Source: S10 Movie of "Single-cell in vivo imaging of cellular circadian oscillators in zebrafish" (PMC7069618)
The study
The authors made a transgenic zebrafish line, Tg(nr1d1:VNP), in which the promoter of the core clock gene nr1d1 drives Venus-NLS-PEST, a short-lived fluorescent protein sent to the nucleus. They use it to follow clock-gene expression in single cells of living larvae.

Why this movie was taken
It is one of six fish (LD fish 6) raised in 12 h light/12 h dark and imaged in the pineal gland by two-photon microscopy from the dorsal side. Green is the reporter. Seven panels show the same fish, left to right: 3.5, 4.0, 4.5, 5.0, 5.5, 6.0 and 6.5 days postfertilization (half days are dusk, whole days are dawn). Each panel is a 3D image stack, so successive frames appear to step through depth, not time; the caption does not state the step or direction. Stacks were computationally aligned, which probably explains slanted black edges. The fish was anaesthetised and embedded for each session and released between. No scale bar is given.

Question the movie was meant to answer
How does reporter signal in individual pineal cells compare across ages and between dawn and dusk, and do cells behave alike?

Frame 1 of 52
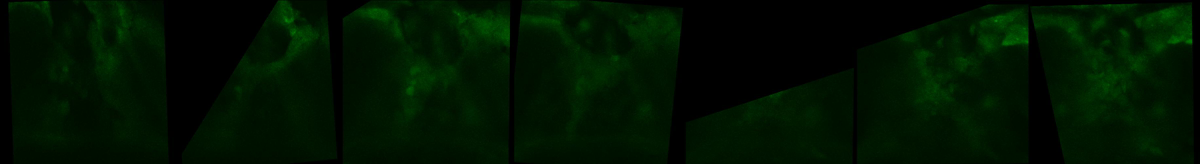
The pineal gland of a zebrafish larva is a small photoreceptive clock organ on the dorsal midline of the brain. Its photoreceptor cells sense light directly and secrete melatonin at night. In each clock cell, CLOCK:BMAL proteins activate nr1d1, and the Nr1d1 protein in turn represses bmal1 genes, a feedback loop that helps shape the daily rhythm. Here the nr1d1 promoter also drives Venus-NLS-PEST, which collects in the nucleus and is degraded quickly, so nuclear brightness tracks recent promoter activity. In whole larvae, nr1d1 transcripts are reported to peak early in the subjective day, about 3 h after dawn (PMC13306773). Sampling one fish at alternating dusks and dawns from 3.5 to 6.5 days asks whether single cells show this swing, whether it grows with age, and whether neighbours agree.

This first plane, at one end of the stack, does not yet show a population of clearly reporter-positive pineal nuclei. At most ages the tissue gives weak, diffuse or strand-like signal, probably autofluorescence or out-of-focus light from tissue next to the gland. It surrounds a darker midline hollow that is not empty: at 4.5, 5.0, 6.0 and 6.5 days it already holds a few faint, compact bodies, possibly the first pineal nuclei coming into focus. At 5.5 days, alignment leaves much of the field empty. Differences between ages here therefore say nothing reliable about the clock; that comparison needs planes with resolvable nuclei.

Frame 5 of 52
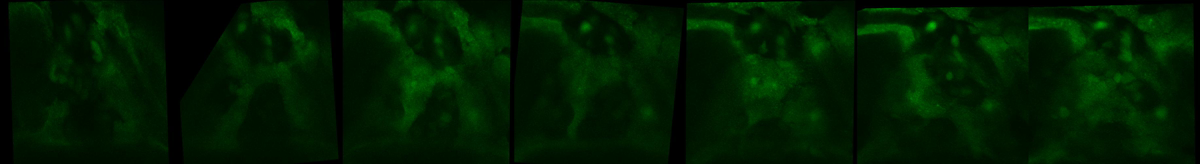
The section is approaching tissue with the first candidate clock-cell nuclei. At every age where the midline is in view, a dark oval region contains a few compact, roughly nucleus-sized spots, elongated and faint at 3.5 days, which sharpen in place from plane to plane, most clearly at 5.0, 5.5 and 6.0 days. Because these planes differ in depth, the brightening means focus is reaching the spots, not that nr1d1 is switching on. Compact shape is what Venus-NLS should give, so some spots are probably reporter-positive nuclei, though autofluorescent cells remain possible. The dark region therefore looks less like a vessel or empty space than like one end of the gland, seen as discrete nuclei against unlabelled cell bodies and spaces.

The broad patch behind it stays mostly diffuse, with a few compact spots in it at the later ages, so it may combine background with nuclei that are not yet in focus. Spots appear at both dusk and dawn ages and differ in brightness within an age, but with so few, and focus varying, neither a daily swing nor true cell-to-cell differences can yet be judged. The sudden appearance of tissue at 5.5 days is only alignment.

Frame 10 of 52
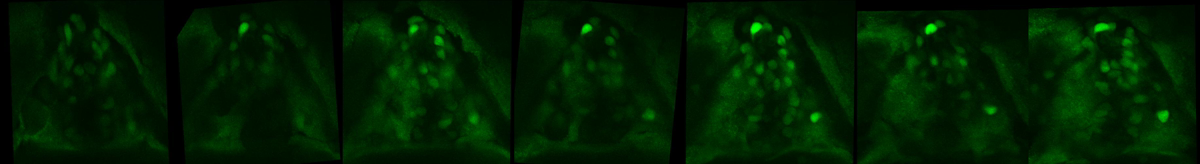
The focal plane has now entered a population of nr1d1-expressing cells, probably the pineal gland itself. Smooth oval bodies of nuclear size come into focus in place, forming rows around a dark, cell-poor centre that could be the pineal lumen. Their shape and numbers strengthen the case for Venus-NLS over autofluorescence. At 5.5 days, much of the diffuse patch resolves into nuclei.

Most resolved nuclei are brighter and more numerous at 4.5, 5.5 and 6.5 days (dusk) than at 4.0, 5.0 and 6.0 (dawn), with 3.5 days still dim. That alternation suggests a daily swing on top of a rise with age, though depth matching needs checking. If nr1d1 transcripts peak near dawn, dusk Venus may reflect hours of translation, maturation and turnover.

Cells are not alike: one at the gland's narrow tip, probably the same cell, stays very bright at both dawn and dusk from 4.0 days. It is already about twice as bright at 4.0 (dawn) as at 3.5 (dusk), which is the opposite of what a dusk-high swing alone would give. A developmental rise in output therefore probably outweighs its daily swing at first.

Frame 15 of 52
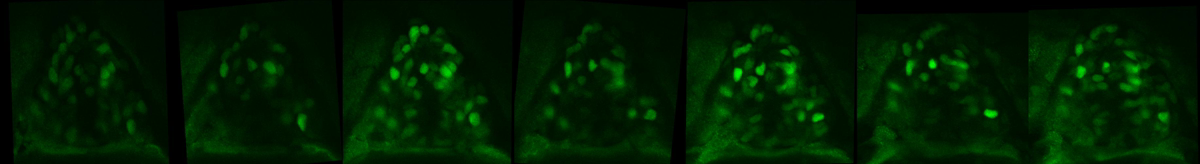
The optical section now cuts through the body of the pineal, where many nr1d1-expressing nuclei surround a darker interior; neighbours sharpen and fade in place as focus passes, not because their promoters switch. The dusk-dawn difference holds across these planes: nuclei are generally brighter and more numerous at 4.5 and 5.5 days than at 4.0, 5.0 or 6.0. Even at 3.5 days, more nuclei are detectable than at 4.0, though all are dim, so most cells may already be cycling at a low level. The 6.5-day gain over 6.0 is in nuclei seen, not in the brightest cells, which are no brighter.

A cell toward one side of the gland's broad base, probably the same one each time, is bright at every age from 4.0 days, dawn included, so a high baseline is not unique to the tip cell. It peaks at different depths (later in the stack at 4.0, earlier at 6.5), so amplitudes need each cell's own peak. Compared that way, it rises from 3.5 to 4.0 days, drops by only about a quarter from 4.5 to 5.0, and does not drop from 5.5 to 6.0. Its swing is thus shallow beside that of its dim neighbours.

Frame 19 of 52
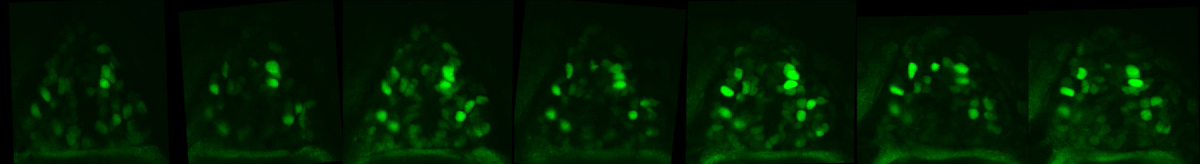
A small group of strongly nr1d1-expressing cells now comes into focus on one flank of the pineal. The diffuse crescent there resolves into tightly packed nuclei, two or three of them very bright at 5.5 days, while cells toward the narrow tip fade as focus leaves them. Similar bright nuclei lie at that position at every age, most modest at 3.5 days, so they are probably the same cells sampled repeatedly. A single strong nucleus also stands on the opposite flank at every age, brightest here at 5.5 and 6.5 days, so high output is not confined to one side.

The swing looks uneven between cells. Many dim nuclei visible at 4.5, 5.5 and 6.5 days (dusk) are faint or undetectable at 4.0, 5.0 and 6.0 (dawn), whereas the brightest flank cells stay obvious at both phases. Since Venus-PEST turns over quickly, their dawn signal suggests continuing promoter output, perhaps a high baseline beneath the rhythm. Cell type or clock-factor levels could set it, but this reporter alone cannot say. Display saturation may hide a larger dusk rise in the brightest of these cells.

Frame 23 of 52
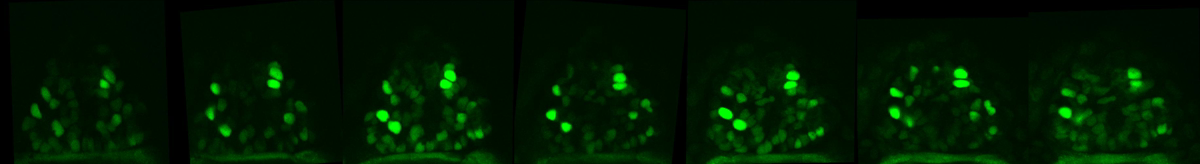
Strongly nr1d1-expressing cells now stand as neighbouring pairs on both flanks of the pineal. As focus reaches the flank opposite the first group, two neighbouring nuclei sharpen in place and become very bright at 4.5, 5.0 and 5.5 days, while the adjacent pair across the gland stays bright. Both pairs are recognisable at dusk and dawn ages, so high output is probably a lasting property of these cells. Meanwhile, the many dim nuclei around the dark interior are again conspicuous at 4.5, 5.5 and 6.5 days but sparse at 4.0, 5.0 and 6.0, which supports an uneven visible swing.

Flank cells that are not clipped show what the strong cells do. The single nucleus beside the new pair, compared at its own peak plane, rises about 1.7-fold from 3.5 (dusk) to 4.0 days (dawn), then loses only about 5% from 4.5 to 5.0. One member of the first pair makes a similar early rise. Developmental rise therefore dominates in these cells, and their steadiness argues that the 5.0-day dimming of other nuclei is not merely weaker illumination. The brightest nuclei look flat and clipped, so their later dusk rises may be underestimated.

At 6.0 and 6.5 days one member of the newly focused pair stays weaker, through either depth mismatch or lower expression. Near the interior, a dim, elongated nucleus appears at 5.5 and 6.5 days, perhaps another cell type or simply an edge-on nucleus.

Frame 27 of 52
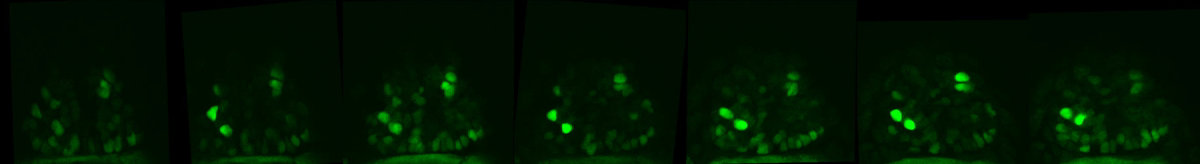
The strongly nr1d1-expressing pairs keep their high output into late development: the partner that was weak at 6.0 and 6.5 days is now bright beside its neighbour. It sharpens over a few planes while the same pair fades at 4.5 days, so depth mismatch, not lower expression, explains most of the earlier gap. The same offset makes this pair look brighter at 4.0 (dawn) than at 4.5 (dusk), and slightly brighter at 6.0 than at 5.5, in this plane. The reversal disappears when each cell is judged at its own peak: the 4.5-day nuclei are then at least as bright as at 4.0, and those at 5.5 and 6.0 are both clipped. It is no evidence of an antiphase clock.

As focus leaves the opposite pair at 4.5 and 5.5 days, a third, dimmer nucleus emerges against it, so very different reporter levels can sit side by side.

Along the broad base, elongated nuclei line up in a row at several ages, dawns included, probably an epithelial arrangement of pineal cells. The row does swing: its typical nucleus loses about 40% of its signal from 4.5 to 5.0 days and again from 5.5 to 6.0, yet stays detectable, so a dimmer cell can cycle without falling to near nothing at dawn. The bright curved band behind the row is probably the front edge of the optic tectum and its covering, which would make this the gland's caudal side.

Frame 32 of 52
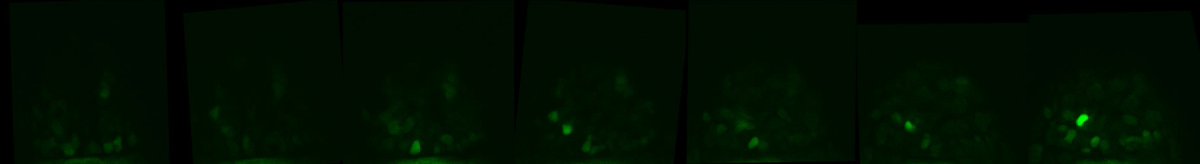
The optical section is now leaving most of the strongly nr1d1-expressing cells, and the pineal population fades in place at nearly every age. Dusk and dawn samples dim together, so this is lost focus rather than promoters shutting off. The stack probably runs from deep tissue toward the dorsal surface: the tissue beside the gland, sharply visible in the first planes, has already dropped to empty background, while the band behind the base retreats caudally. If so, the cells fading here form the gland's dorsal cap, and light loss at depth is not the cause. The flank pairs do not fade in step: at 6.0 days the opposite pair goes first, then the outer member of this pair, while its inner partner lasts longest, so these cells sit at staggered depths.

At 6.5 days the inner member instead stays intense, briefly bean-shaped, while its partner fades. Its peak plane was therefore still ahead at frame 27. The curved outline could be a lobed nucleus or two touching nuclei; nothing shows a division.

Near the broad base, another nucleus comes into focus at 4.5 days, brighter than probable counterparts at 4.0 and 5.0. That fits higher dusk output, but the 5.5-day candidate is only moderate, so the swing or the depth match varies.

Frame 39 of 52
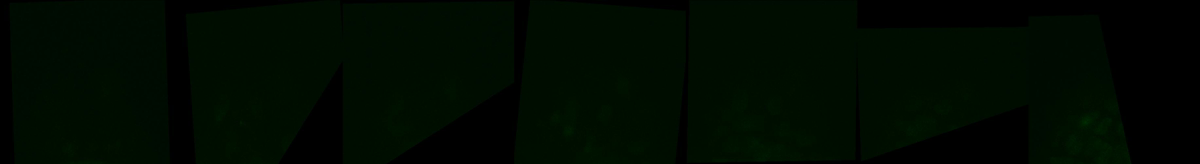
The pineal's nr1d1-expressing cells now drop out of the optical section at every age, and their loss reports depth rather than clock phase. The strongly expressing cell at 5.0 days (dawn) outlasts its probable counterpart at 5.5 (dusk), while the 6.5-day inner flank cell outlasts every other strong flank cell, so persistence does not sort by time of day.

That 6.5-day cell dims steadily in place and keeps one continuous body as its curve softens to an oval. This favours a single indented nucleus over two touching nuclei, without excluding them.

As it dims, broader, faint oval bodies remain around it, with similar ones filling the gland's outline at 5.5 and 6.0 and fainter ones at 5.0 days. If the stack is rising toward the surface, they are probably low-expressing cells of the gland's dorsal cap or cells of the tissue covering it, although out-of-focus signal could contribute. They are seen at dusk and dawn alike, mainly at the older ages. Their dimness cannot be read as weak promoter activity without knowing what they are, and alignment has cut away tissue at 4.0, 4.5, 6.0 and 6.5 days, so cell counts no longer compare.

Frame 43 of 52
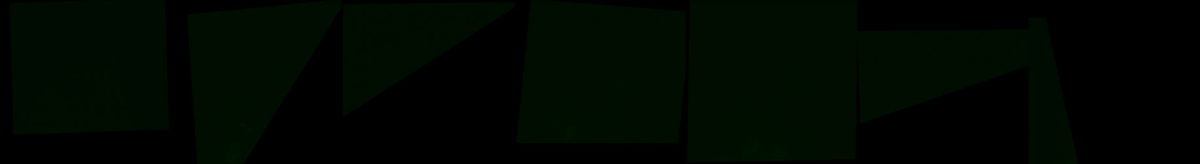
The section has now passed beyond nearly all resolvable nr1d1-expressing nuclei, so this is probably the dorsal edge of the pineal population rather than the clock shutting down. The last cells fade in place at both dusk and dawn ages, clearest at 5.5 days, where the field is still almost whole; at 5.0 days the edge of the field is already being cut off. The broad, faint bodies fade too, and no new layer of bright nuclei replaces them. The surrounding field is at empty background, as expected if the plane is leaving the top of the head, so cells hidden by weak signal collection are unlikely.

The 6.5-day flank cell dims first and is then lost at the alignment edge, so its full depth is not shown. At 4.0 days (dawn), a faint oval body remains after it has gone, and a couple of faint bodies also linger near the base at 5.5 (dusk), so the last signal seen does not mark one phase. Bright points nearby at 4.0 look too small for nuclei and may be autofluorescent. These planes add nothing reliable about daily swing.

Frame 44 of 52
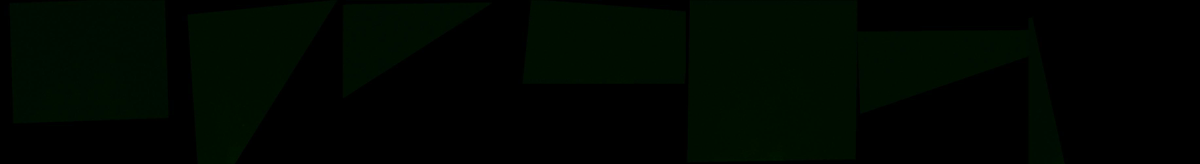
The pineal shows no new nr1d1-expressing cells in this plane, and nothing here reports a change in promoter activity. The main difference is at 5.0 days, where alignment removes the part of the gland that still held a faint, blurred patch one plane earlier. That patch is cut off rather than seen to fade, so although the strong cells had dimmed, their last signal is not followed to its end.

Where tissue remains, very weak patchy signal persists at 3.5 and 5.5 days, and a somewhat more concentrated patch at 4.0. It lies roughly where the gland's cells were, so it is probably out-of-focus Venus light from nuclei already passed, though dim cells in the overlying covering or autofluorescence could contribute. It appears at both dusk and dawn ages and lacks nuclear outlines, so it cannot be read as clock phase.

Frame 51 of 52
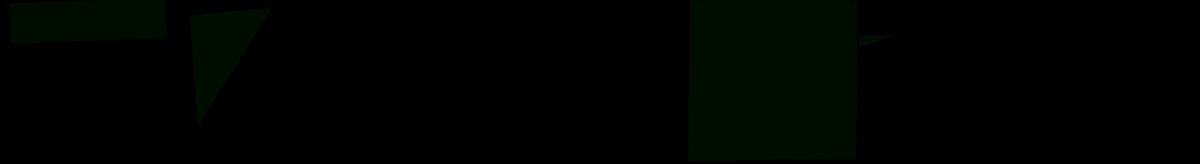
The pineal's last nr1d1 reporter signal sinks to background, and no further layer of clock cells appears. The best evidence is at 5.5 days, the only age whose field stays whole: the weak patch loses contrast gradually over several planes, and nothing within it sharpens into a nucleus. That favours out-of-focus Venus light from cells already passed over dim cells in an overlying layer. At 3.5 and 4.0 days the patches also weaken, but alignment removes their location before the end, and at the other ages almost no tissue is left.

Because the rest of the field is already empty, these planes probably lie above the gland, near or outside the skin, and mark the dorsal limit of the detectable population, not a clock phase. The case for a dusk-high swing, uneven between cells and on top of a rise with age, rests on the earlier planes with resolved nuclei. It holds best for dim cells; the brightest are too clipped to give amplitudes even at their own peak depth.

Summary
In pineal clock cells, CLOCK:BMAL activates nr1d1, whose protein represses bmal1 genes. The nr1d1 promoter here also drives short-lived nuclear Venus, so brightness reflects recent promoter output. The movie passes through one fish's pineal at seven ages; changes between frames are depth, not time, probably from deep tissue toward the dorsal surface. A few candidate nuclei lie in the first planes; a population appears from about frames 5 to 10, surrounds a darker interior that could be a lumen (frames 15 to 23), and leaves focus by about frame 43. Dim nuclei alternate strongly. Matched between ages at their own peak depth, they roughly double from 4.0 to 4.5 days, halve by 5.0, double by 5.5, lose about a third by 6.0 and gain about 1.4-fold by 6.5, so dusk is high. The brightest cells, including flank pairs, instead rise from 3.5 (dusk) to 4.0 (dawn) and stay bright at both phases. Transcripts are reported to peak about 3 h after dawn (PMC13306773), so dusk-high Venus probably includes a delay from protein production, maturation and turnover.

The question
Largely answered for dim cells, partly for bright ones. Dim cells are higher at dusk and keep alternating; their level is above the 3.5-day start at later dusks but does not climb steadily. Cells do not behave alike: unclipped bright cells lose only about 5% from 4.5 to 5.0 days while dim ones halve, so that difference is not just a change in illumination. The frame 27 reversal in the flank pairs is depth mismatch and disappears at each cell's own peak. Clipping from 4.5 days hides the strongest cells' amplitudes, and background tissue also varies between sessions. Another fish in the study (LD fish 1) shows the dusk-high alternation from 5.0 days but not before, so its onset may differ between fish. Two phases per day cannot give peak times, and light-dark cycling cannot separate clock control from direct light effects. Late frames add nothing about rhythm.

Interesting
First, strongly expressing cells form pairs on both flanks and appear to recur across ages (frames 23 to 27). They could be a distinct cell type or sister cells, or reflect uneven transgene expression. I am fairly confident of the pattern, less of cell identity. Test with photoreceptor and neuronal markers, lineage tracing, more fish and endogenous nr1d1 in situ hybridisation.

Second, in bright cells a developmental rise seems to outweigh the daily swing: their signal goes up at the first dawn, when most dim cells go down slightly. Bright cells could instead look flat because they peak midway between dawn and dusk. A sister fish sampled every two hours from 5.0 days makes that less likely, since nearly all its trackable strong cells crest 12 to 14 h into the series, near dusk if it began at dawn. Confidence is moderate. Test with unclipped two-hourly stacks at 3.5 to 4.5 days, in light-dark and constant darkness.

Third, elongated nuclei line up along the broad, probably caudal, base (frame 27). Their signal stays visible at dawn yet falls by about 40% from dusk, so they swing about as much as other dim cells and do not form a flat zone. I am moderately sure of the row and its swing, unsure of cell type. Test with membrane and glial markers plus tracking of the row's cells.

